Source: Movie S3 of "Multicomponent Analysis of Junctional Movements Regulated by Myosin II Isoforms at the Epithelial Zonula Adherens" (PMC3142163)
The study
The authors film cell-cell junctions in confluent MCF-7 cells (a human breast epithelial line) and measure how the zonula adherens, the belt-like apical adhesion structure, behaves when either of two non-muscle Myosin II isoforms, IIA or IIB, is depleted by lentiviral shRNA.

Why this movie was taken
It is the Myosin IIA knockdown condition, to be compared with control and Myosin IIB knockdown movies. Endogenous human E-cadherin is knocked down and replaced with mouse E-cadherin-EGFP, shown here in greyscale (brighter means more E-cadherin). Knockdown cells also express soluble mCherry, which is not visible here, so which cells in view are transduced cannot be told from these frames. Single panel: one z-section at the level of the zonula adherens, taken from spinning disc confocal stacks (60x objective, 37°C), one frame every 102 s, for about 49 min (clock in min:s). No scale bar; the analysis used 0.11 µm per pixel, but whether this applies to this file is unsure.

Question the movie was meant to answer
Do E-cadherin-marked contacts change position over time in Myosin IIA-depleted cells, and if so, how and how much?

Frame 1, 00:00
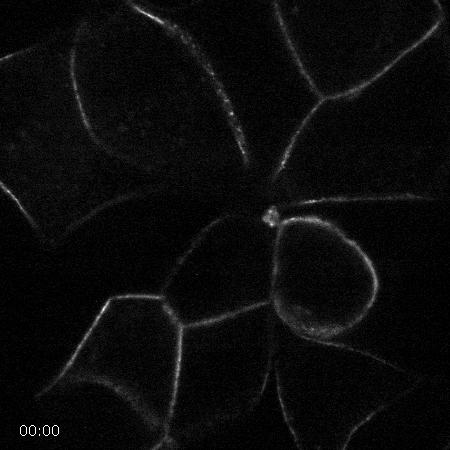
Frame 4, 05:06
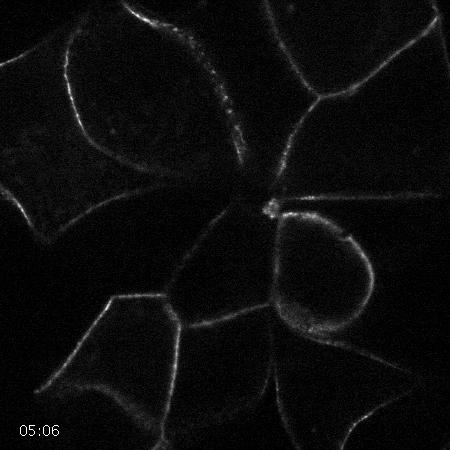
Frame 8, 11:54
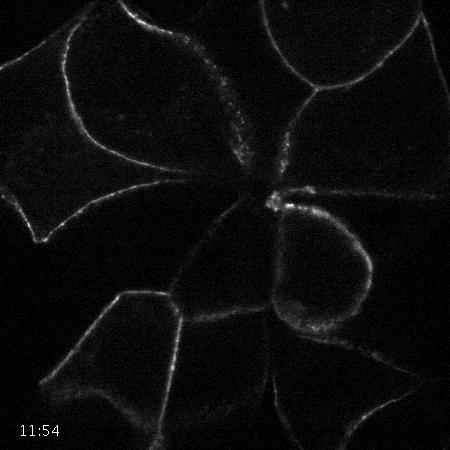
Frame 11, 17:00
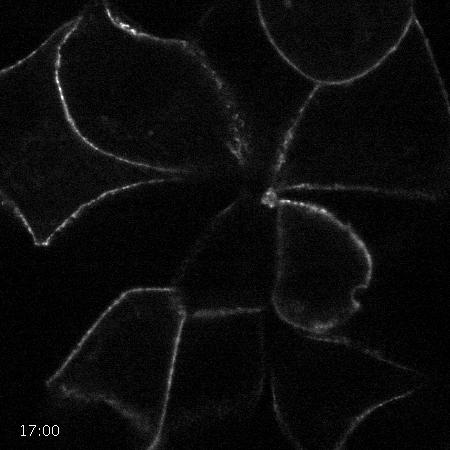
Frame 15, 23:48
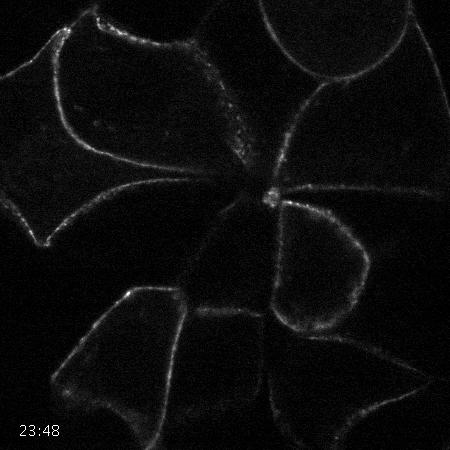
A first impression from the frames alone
Three transient deformations run in sequence around one neighbour's perimeter, each bulging away from that neighbour. Seen: the upper outer edge of the round cell notches inward (about frames 2-6). The horizontal contact then swells and kinks upward (frames 7-9), at a spot already rich in E-cadherin at frame 1. The lower outer edge of the round cell then dents inward (frames 9-14). The same right-hand neighbour borders all three sites, and each deformation points away from it. The notes treat the dents as the round cell's own cortex buckling. Inference: the right-hand neighbour may instead be making local outward protrusions or blebs at one site after another, or passing a contractile pulse around its cortex. The third dent (frames 17-21) lies on the same neighbour's border. Three or four events cannot prove a sequence.

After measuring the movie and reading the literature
Brief dents appear in a cell's shared border
In one field of breast cells treated to lower one myosin motor, the border between two cells folded three times at two spots, by about one micrometre, and smoothed out within minutes, but not in an order that would mean a signal running around the neighbouring cell.

The decisive test, which cell's cortex acts first, cannot be run on this movie: E-cadherin marks both membranes as one line. What follows is shape and timing only.

In this Myosin IIA knockdown field, a rounded cell shares its curved outer edge with a large cell on its right. That edge folds in three episodes at two spots: the upper part at frames 3-5 (5.0 px at frame 4), the lower part at frames 10-15 (5.9 px at frame 10), and the same lower spot again at frames 17-20 (4.6 px at frame 19), nearly flat between at frame 16. Depth is about 1 um on the Fig 2B scale bar. Drift, saturation and repeated frames do not explain it.

The idea of one sequence round the neighbour is not supported. In 3 of 3 episodes the inward dent has a partner horn of 3.3-3.8 px towards the neighbour, so it is a fold, not simply a bulge away. The horizontal-contact event is weak, 1.7 px against 0.4-1.0 before, without shown swelling, and similar values return later. The sites run upper edge, horizontal contact beyond the corner, lower edge, lower edge again: no steady travel.

By one measure applied to all traces, offsets of 3 px or more occur on 1 of 12 reliable contacts here, 0 of 9 in control and 0 of 15 in Myosin IIB knockdown. Two more contacts here exceed 3 px, but I judged their traces unreliable; including them gives 3 of 14. One contact in one field cannot show an effect of Myosin IIA.

Cause is untested. Folding of a slack contact is my best guess, at about 50%. For it are the paired horn, the repeat at one spot and the perimeter gain at similar area before the second fold. Against it, the convex outline grew too, which may mean stretch, and the pocket at frames 10-12 looks as a push would. A neighbour's protrusion remains possible; so does activity in the round cell. Both cells are starred as transduced, so a knockdown boundary is not the reason.

The source paper reports larger, rougher junction oscillations in Myosin IIA knockdown, measured at contact midpoints, and none of Figs 1-4 or S1-S4 plots a local fold. Outside it, wrinkling of the adherens belt over minutes is described as common and micrometre-scale actin protrusions at junctions are known. What remains new is one example in MCF-7 cells, folding twice at a fixed spot.

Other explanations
1. Local protrusion or bleb from the right neighbour, about 25%. For: rounded pocket at frames 10-12. Against: outward horn in 3 of 3 episodes; 3 px folds on only 1 of its 3 reliably traced contacts; pocket lasts about 6 frames (10 min), long for a bleb (established knowledge), though 102 s sampling cannot exclude repeated blebs.
2. Local activity of the round cell pulling its side inward, about 15%. Fits as well; no marker.
3. Contractile pulse running round the neighbour, about 3%. Against: non-monotonic order and a repeat at one site; 3 episodes plus 1 weak kink cannot establish a sequence.
4. Focus or tilt change in a single z-plane, about 7%. Against: smooth change over several frames with adjacent edge sharp. Not testable without the stack.
A transduced/untransduced boundary is not the cause: both cells carry asterisks in Fig 2B. Knockdown level per cell is unknown.

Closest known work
PMC11175506 (opened, passages): nearest. States that fluctuating wrinkles of the adherens belt, driven by stochastic actomyosin bursts and lasting minutes, often arise in development; its own histoblast folds form by buckling over about 20 h. Same: folding of an E-cadherin belt. Differs: fly tissue, no repeat at a fixed site described in the passages read. Left as new: only this example in MCF-7 cells.
PMC3142163 (source, opened): same movie; irregular junction oscillation after Myosin IIA loss, at contact midpoints.
PMC9209458 (opened, passages): small actin protrusions, 1.1 um high and 2.1 um wide, from fly junctions; larger after Pak3 RNAi. Same size range; actin was imaged there.
PMC6119192 (abstract only): oscillating junction-based lamellipodia in endothelium.

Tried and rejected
Polar tracing of the round cell: wrong centre, top cut off, jumped to the lower contact. Open-contact tracker 1: traces shrank. Tracker 2 held and recovered the visible dents.
Two main-movie contacts also exceed 3 px and were excluded: LOW (26 of 30 frames) and UL_top (19 of 30). I judged both traces unreliable (LOW next to the round cell's base; UL_top broad and punctate, which the neighbour does not touch). Counting them gives 3 of 14. True kinks there are not excluded.
By eye a lower-right swelling (LOW, frames 7-11) overlaps the horizontal kink in time, but width does not separate it from noise. A hook near the upper-left junction (frames 15-21), not on the right neighbour, was not traced. Late HORIZ column values after frame 22 are unreliable.
Searches: checks.

